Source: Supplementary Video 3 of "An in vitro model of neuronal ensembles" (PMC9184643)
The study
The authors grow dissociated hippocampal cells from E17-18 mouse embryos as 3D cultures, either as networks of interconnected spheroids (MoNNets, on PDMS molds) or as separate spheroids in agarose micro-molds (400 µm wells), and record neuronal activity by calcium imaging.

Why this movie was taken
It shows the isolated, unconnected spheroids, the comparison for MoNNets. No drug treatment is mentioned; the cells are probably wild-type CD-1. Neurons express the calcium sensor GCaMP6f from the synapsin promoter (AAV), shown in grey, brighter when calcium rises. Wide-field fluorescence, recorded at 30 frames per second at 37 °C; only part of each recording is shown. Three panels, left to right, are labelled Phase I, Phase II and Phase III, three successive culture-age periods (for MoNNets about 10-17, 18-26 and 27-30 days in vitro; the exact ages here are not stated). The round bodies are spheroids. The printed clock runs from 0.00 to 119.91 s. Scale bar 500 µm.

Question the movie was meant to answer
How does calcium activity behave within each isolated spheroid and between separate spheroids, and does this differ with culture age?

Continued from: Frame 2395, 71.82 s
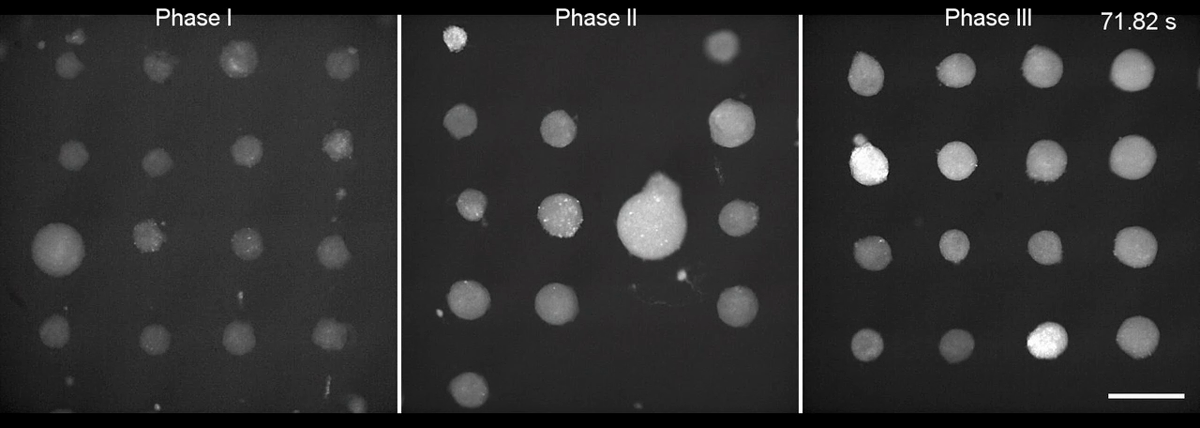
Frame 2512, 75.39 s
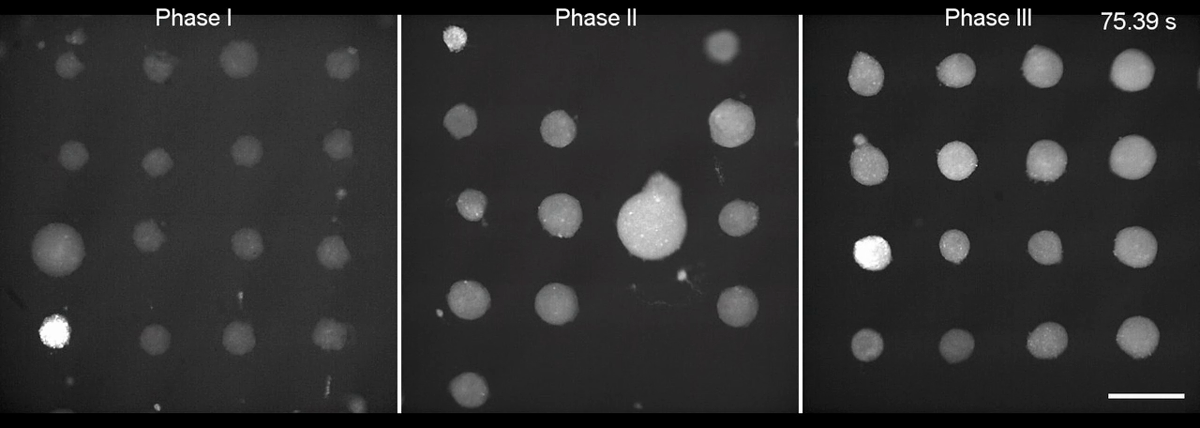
The Phase III networks pass through another busy stretch: with the two that ignited earlier, six of them fire within about five seconds. A third-row network lights up by 72.45 s, the top-left one by 73.08 s, a second-row one by 74.13 s and the left third-row one by 75.39 s. The order zigzags instead of advancing from neighbour to neighbour, so independent timing still fits, although one cluster cannot exclude a weak shared influence.

The third-row and top-left networks both go from smooth to speckled by 74.13 s, probably as neurite or deep-cell calcium fades and individual somata stand out. The second-row rise is smaller and largely gone by 74.76 s, perhaps because its bright baseline leaves the sensor less range. These completed bursts last roughly one to three seconds, consistent with quick termination.

In Phase I, the bottom-left network ignites between 74.13 and 74.76 s while the large spheroid above shows no matching burst. Phase I's weak rises subside without igniting, and the Phase II third-row neurons return to near baseline.

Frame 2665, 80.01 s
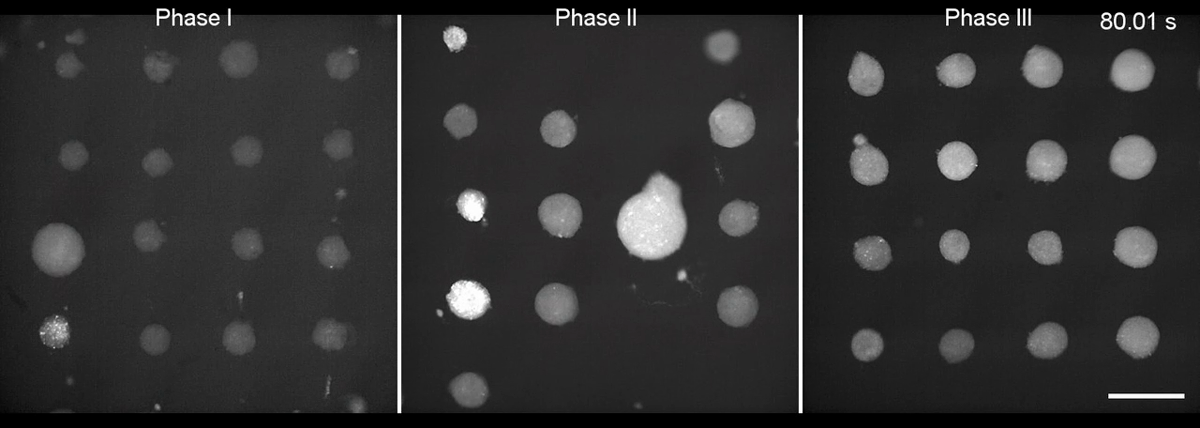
Two vertically adjacent Phase II networks fire in succession. The left third-row one is partly raised at 77.70 s and fully bright by 78.33 s; the one below is still quiet then, half-raised at 79.17 s and at full brightness by 80.01 s. Both were caught partway up, perhaps because recurrent synapses recruit their neurons over several hundred milliseconds. The lag would suit a weak relay, but no process bridges the pair and the spheroid beside each stays at baseline, so independent timing remains simpler unless this order repeats.

In Phase III, another third-row network ignites by 77.70 s, is fading by 78.33 s and is near baseline by 79.17 s, while the spheroid between it and the recovering left one stays quiet. The Phase I bottom-left neurons, by contrast, still hold scattered bright cells over five seconds after igniting, probably through residual firing. This again favours faster termination in older cultures. Phase I's large spheroid gives another sub-second volley at 79.80 s, and the fused Phase II body is just igniting at 80.01 s, keeping close to its own rhythm.

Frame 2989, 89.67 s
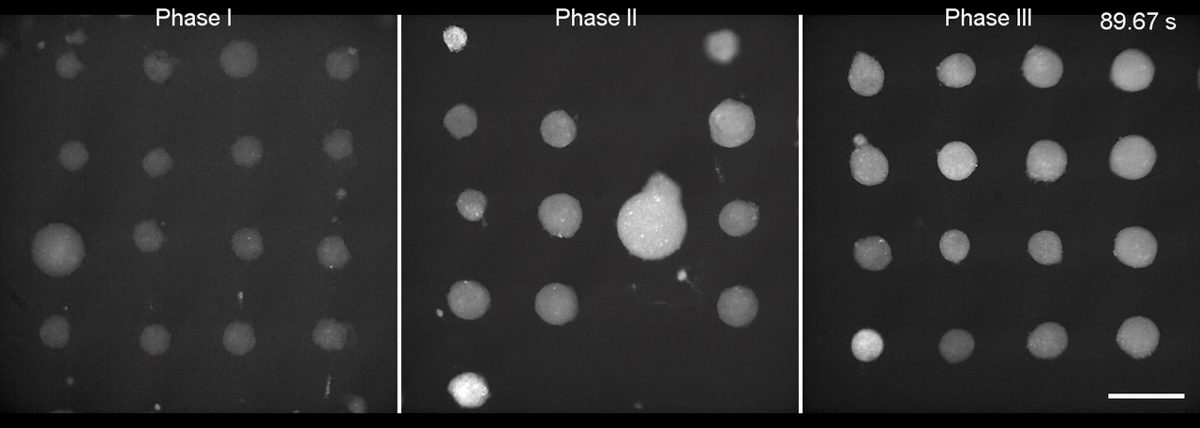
The networks keep bursting on separate schedules, and the two Phase II neighbours that fired in succession now recover without repeating that order. Their neurons turn speckled by 81.48 s and settle near baseline around 85 s, several seconds after igniting. The network below them fires only between 87.99 and 89.67 s. That carries the sequence down the column, but a lag of some ten seconds is far too long for ordinary synaptic relay. The lower-left Phase III network ignites in the same window in a separate culture, which again shows that chance alignments are common.

In Phase III, a right-end second-row network fires at 80.22 s. Two top-row networks then ignite within about 0.2 s of each other, at 81.69 and 81.90 s, while the spheroid between them stays quiet; both have recovered by 84.84 s.

The top-right Phase II network is bright by 84.84 s, dims, and rebrightens near 88 s before settling. Renewed firing therefore prolongs this burst, as in the long Phase II burst near 30 s. The small Phase II spheroid also bursts from 84.42 s, though the spheroids near it stay quiet.

In Phase I, two third-row spheroids brighten weakly throughout and fade within about a second, leaving a few bright cells. These again look like volleys that do not become sustained bursts.

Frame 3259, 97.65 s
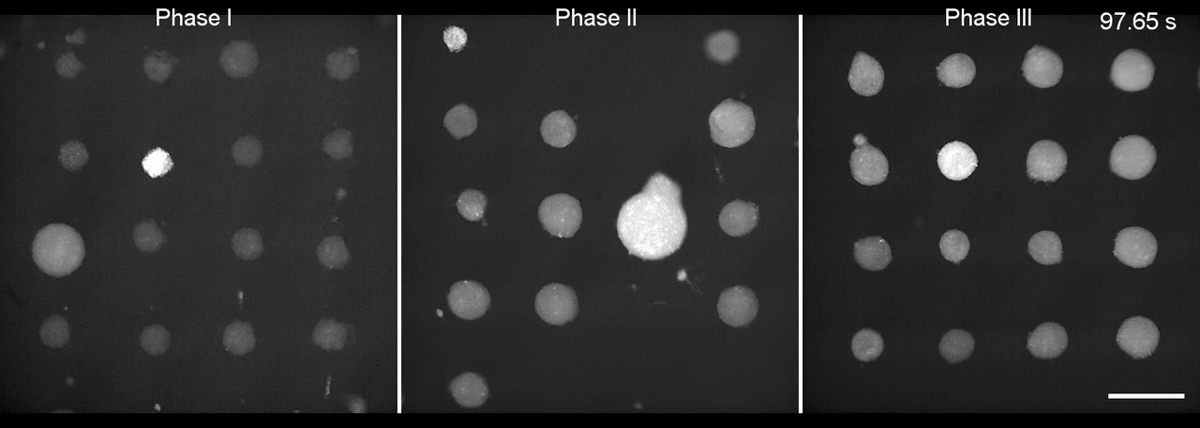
The youngest networks now produce fairly short whole-population bursts. In Phase I, a top-row and a second-row spheroid, not direct neighbours, are both quiet at 92.40 s and ignite within about 0.2 s of each other. By 95.13 s both are speckled; the top-row one is nearly recovered by 96.39 s, while the other keeps some bright cells. They stay above half-height for two to three seconds, so the top-row network, which held its earlier burst for nearly six, can end one much sooner. The second-row spheroid's right-hand neighbour ignites only between 96.39 and 97.65 s, by which time the first has nearly recovered, too late for ordinary synaptic relay. Two bottom-row networks rise weakly in turn, probably as brief volleys.

In Phase III, the top-left network's bright phase falls entirely between 93.66 and 96.39 s and lasts about one second at half-height, so older networks still give the shortest events. The lower-left one recovers by 92.40 s, and the lowest Phase II network takes slightly longer.

At 97.65 s a second-row Phase III network, the fused Phase II body and Phase I's large spheroid brighten too, again coinciding across separate cultures.

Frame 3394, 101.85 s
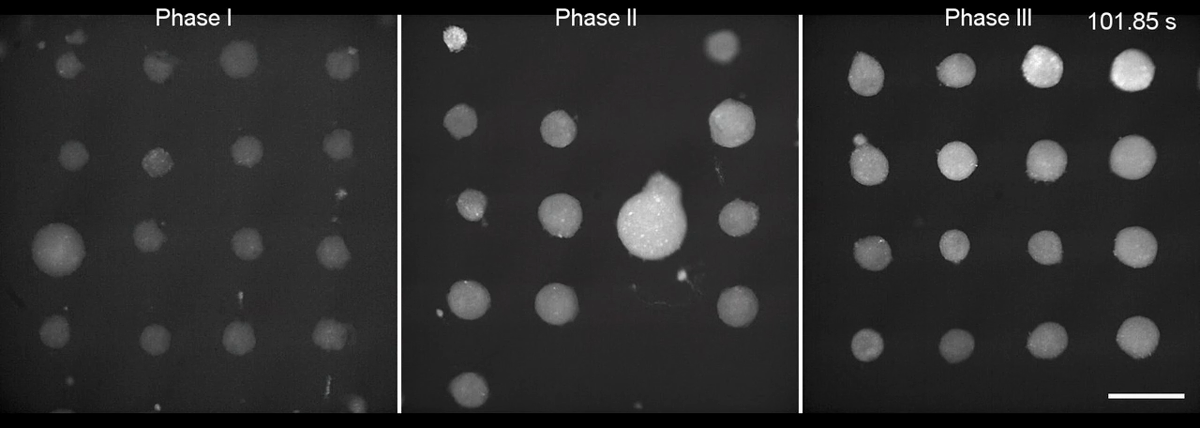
The active networks mostly clear their calcium before two neighbouring Phase III spheroids, at the right of the top row, ignite between 101.43 and 101.85 s. At 101.64 s the left one is further up its rise, so it probably fired a fraction of a second earlier. Near 41 s the right one fired while this neighbour stayed quiet, so the pair is not tightly coupled. A weak link cannot be excluded, but chance remains simpler.

In Phase I, the second-row burst fades gradually to scattered bright cells by 101.01 s and is near baseline at 101.85 s, probably as residual firing ends and calcium is extruded. The large spheroid below was over its brief volley within about a second, so the two signals report different kinds of activity: a sustained burst and an unsustained flash.

In Phase II, the spheroid beside the fused body is bright by 98.49 s, speckled by 99.12 s and almost recovered by 101.01 s. This brief burst overlaps the fused body's decline, but that body has burst before without a matching burst here.

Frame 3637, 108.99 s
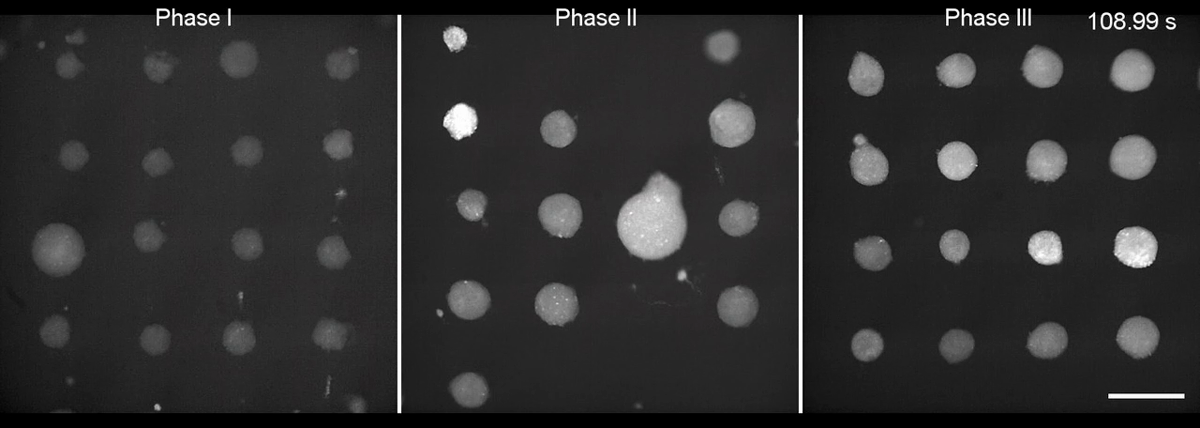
The networks return to scattered bursting, with most sustained activity in Phases II and III. The two top-row Phase III neighbours have largely recovered by 103.11 s. The budded network is then fully bright at 104.16 s, speckled at 105.42 s and near baseline by 106.68 s. The right-end network of the same row fires at 105.42 s, as strongly as in its own earlier bursts, but those between them stay quiet. The small Phase II spheroid also bursts from about 104.2 s.

A lower-row Phase II network goes from baseline at 104.16 s to a smooth glow at 105.42 s, then to sharp bright cells by 106.68 s, again fitting early neurite or deep-cell calcium before surface somata stand out. A few cells are still bright at 108.99 s, so recovery outlasts that of the budded Phase III network.

A second-row Phase II network and the right-end third-row Phase III network both ignite by 108.36 s, and the Phase III neighbour to the left follows at 108.99 s. This is another Phase III neighbour pair, but a different one, so a specific link remains unproven. Phase I gives only weak volleys, two of them at opposite ends of the third row at 104.79 s.

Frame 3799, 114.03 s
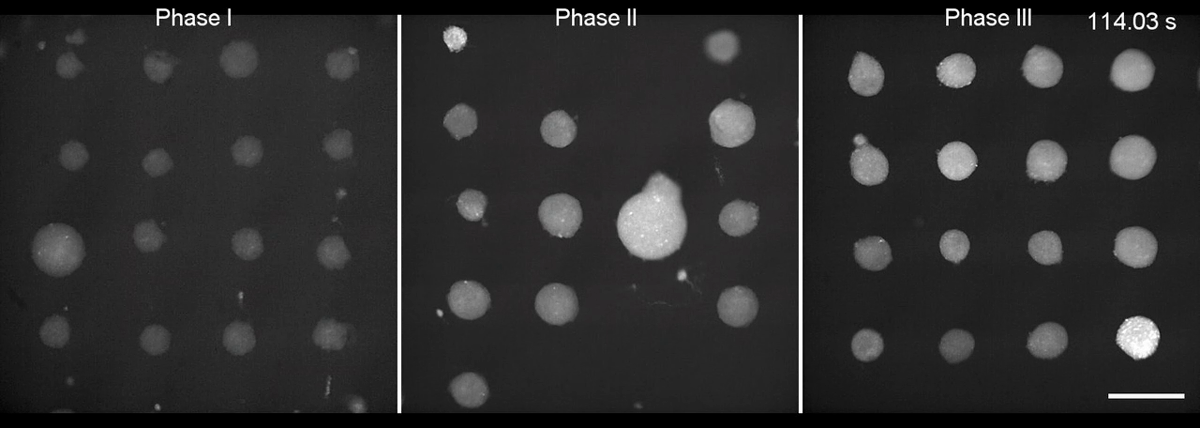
The three networks that ignited near 108.5 s now shut down in turn. The right-end third-row Phase III spheroid, which fired first of its pair, has lost most of its signal by 109.83 s, while its neighbour, which started 0.6 s later, is still bright and speckled; that one nears baseline by 111.51 s. Each stays above half-height for about 1.3–1.5 s, so the gap between them mostly reflects the later start. The Phase II network ignited with the right-end spheroid but stays above half-height for about 2.3 s, keeps scattered bright cells at 111.51 s and settles around 112.35 s. This pair with matched onsets fits quicker termination in older cultures, perhaps through stronger inhibition, synaptic depression or potassium currents.

After a brief lull, a top-row Phase III network fires by 113.19 s and is already fading at 114.03 s, when the lower-right corner network ignites. The two lie far apart, and the spheroids between them stay quiet, so spread is unlikely. The corner network's somata are sharp at full brightness, so any earlier smooth stage was short. Phase I spheroids show only weak, brief volleys.

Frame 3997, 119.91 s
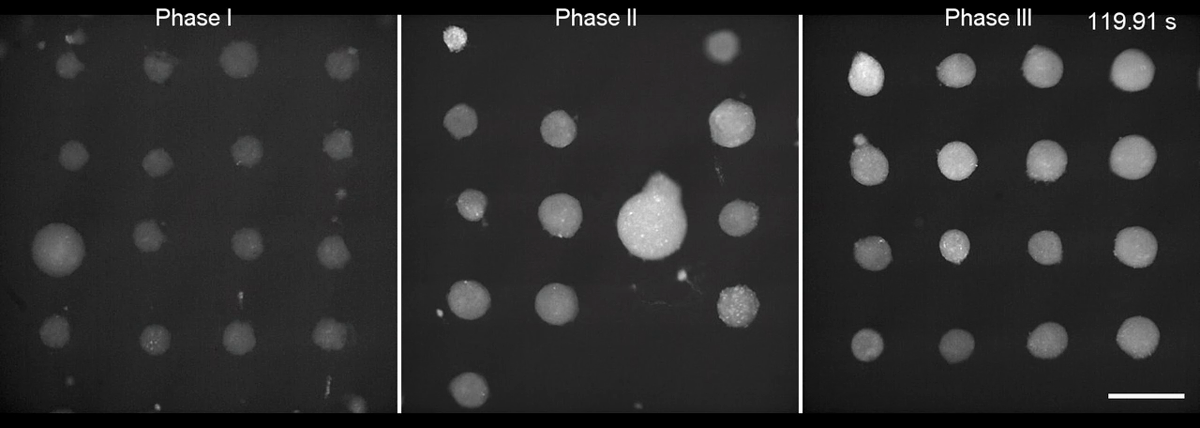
The recording ends with networks still bursting separately. In Phase II, the fused body bursts from 114.24 s and mostly subsides by 115.92 s, its seventh near-identical burst at intervals of 16–19 s. The upper spheroid to its right then ignites, stays high through 117.81 s and nears baseline at 119.91 s. The lower one glows smoothly at 117.81 s and shows sharp bright cells at 118.86 s, while the spheroid between them stays quiet, which argues against local spread.

In Phase III, a second-row network fires at 115.08 s as the corner network recovers. A third-row network is partly raised at 117.81 s, just as the Phase II one is, peaks before 118.86 s and has largely faded by 119.91 s, when the top-left one is bright. Phase I shows only weak rises, most of them brief spheroid-wide volleys.

Overall, neurons synchronise within spheroids without consistent coordination between them. Complete bursts stayed above half-height for about 0.8–2.1 s in Phase III, 1.5–6.9 s in Phase II and 1.9–5.7 s in Phase I, so the older networks here ended their bursts sooner. One recording per age still keeps the link to age tentative.

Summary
Each spheroid is a separate hippocampal network. Recurrent excitatory synapses probably recruit its neurons into shared bursts: calcium enters, GCaMP6f brightens, and the signal falls as firing stops and calcium is extruded. One Phase I network was already bursting at 0.00 s, and its row neighbour went from baseline to bright throughout between 1.05 and 1.68 s. Over the two minutes, about 16 sustained bursts appeared in Phase I, 29 in Phase II and 53 in Phase III, usually while neighbours stayed at baseline. Some networks kept their own rhythm: the fused Phase II body fired seven near-identical bursts 16–19 s apart, and the top-right Phase III network fired about every 20 s. Phase III was sometimes busy, with six networks firing between 71 and 75.4 s in no neighbour-to-neighbour order. Phase I also gave about 70 weak rises, most of them flashes across the whole spheroid lasting about half a second. At 119.91 s a Phase III network was bright while a Phase II one was still recovering.

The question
Within spheroids the answer is clear: neurons burst together, and the budded Phase III spheroid and the fused Phase II body fire with all their parts. Between spheroids, no coordination was found. Near-coincident onsets were no more frequent than chance within any panel, and equally tight alignments arose between separate cultures (24.99 s). In contrast, interconnected MoNNets in the same study's Videos 1 and 2 co-fired clearly more often than chance. Single neighbour pairs aligned (22.89, 48.51, 101.64 s), and one Phase I pair did so again weakly at 69.30 s, but its members also fired apart. A weak link cannot be excluded. With age, bursts became more frequent and shorter: median time above half-height was about 2.5 s in Phase I, 2.3 s in Phase II and 1.3 s in Phase III, with almost no overlap between Phases I and III. Display clipping lengthens the Phase I values somewhat. Electrical recordings of cortical cultures also show bursts shortening with age (PMC1420316). Each phase here is one recording, so age is not separated from differences between cultures.

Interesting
First, bursts began as a smooth glow and became speckled as they faded (7.56, 42.42, 105.42–106.68 s), at all three ages. Compared at equal brightness, spheroids were more speckled on the way down than on the way up. Calcium may rise in neurites or deep cells before surface somata stand out. I am confident of the sequence, less of the cause, since out-of-focus light contributes. Light-sheet imaging with soma-targeted GCaMP would test it.

Second, the weak flashes occurred only in Phase I. They span the spheroid, so they are probably synchronous volleys that young, sparse excitation cannot sustain, not small groups of cells. Phases II and III looked all-or-none. Graded optogenetic stimulation at each age, with and without partial AMPA- or NMDA-receptor block, could test what turns a volley into a burst.

Third, burst length seems set by how long firing lasts. The final decay was similar at all ages, near one second, but the active phase was longer in the younger cultures, and two long Phase II bursts rebrightened on the way down (30–32 and 88 s). Inhibition, synaptic depression or potassium currents may end bursts sooner in older networks. I am confident of the timing, not the mechanism. GABA-A or potassium-channel blockers on isolated spheroids, with electrical recording, would help.

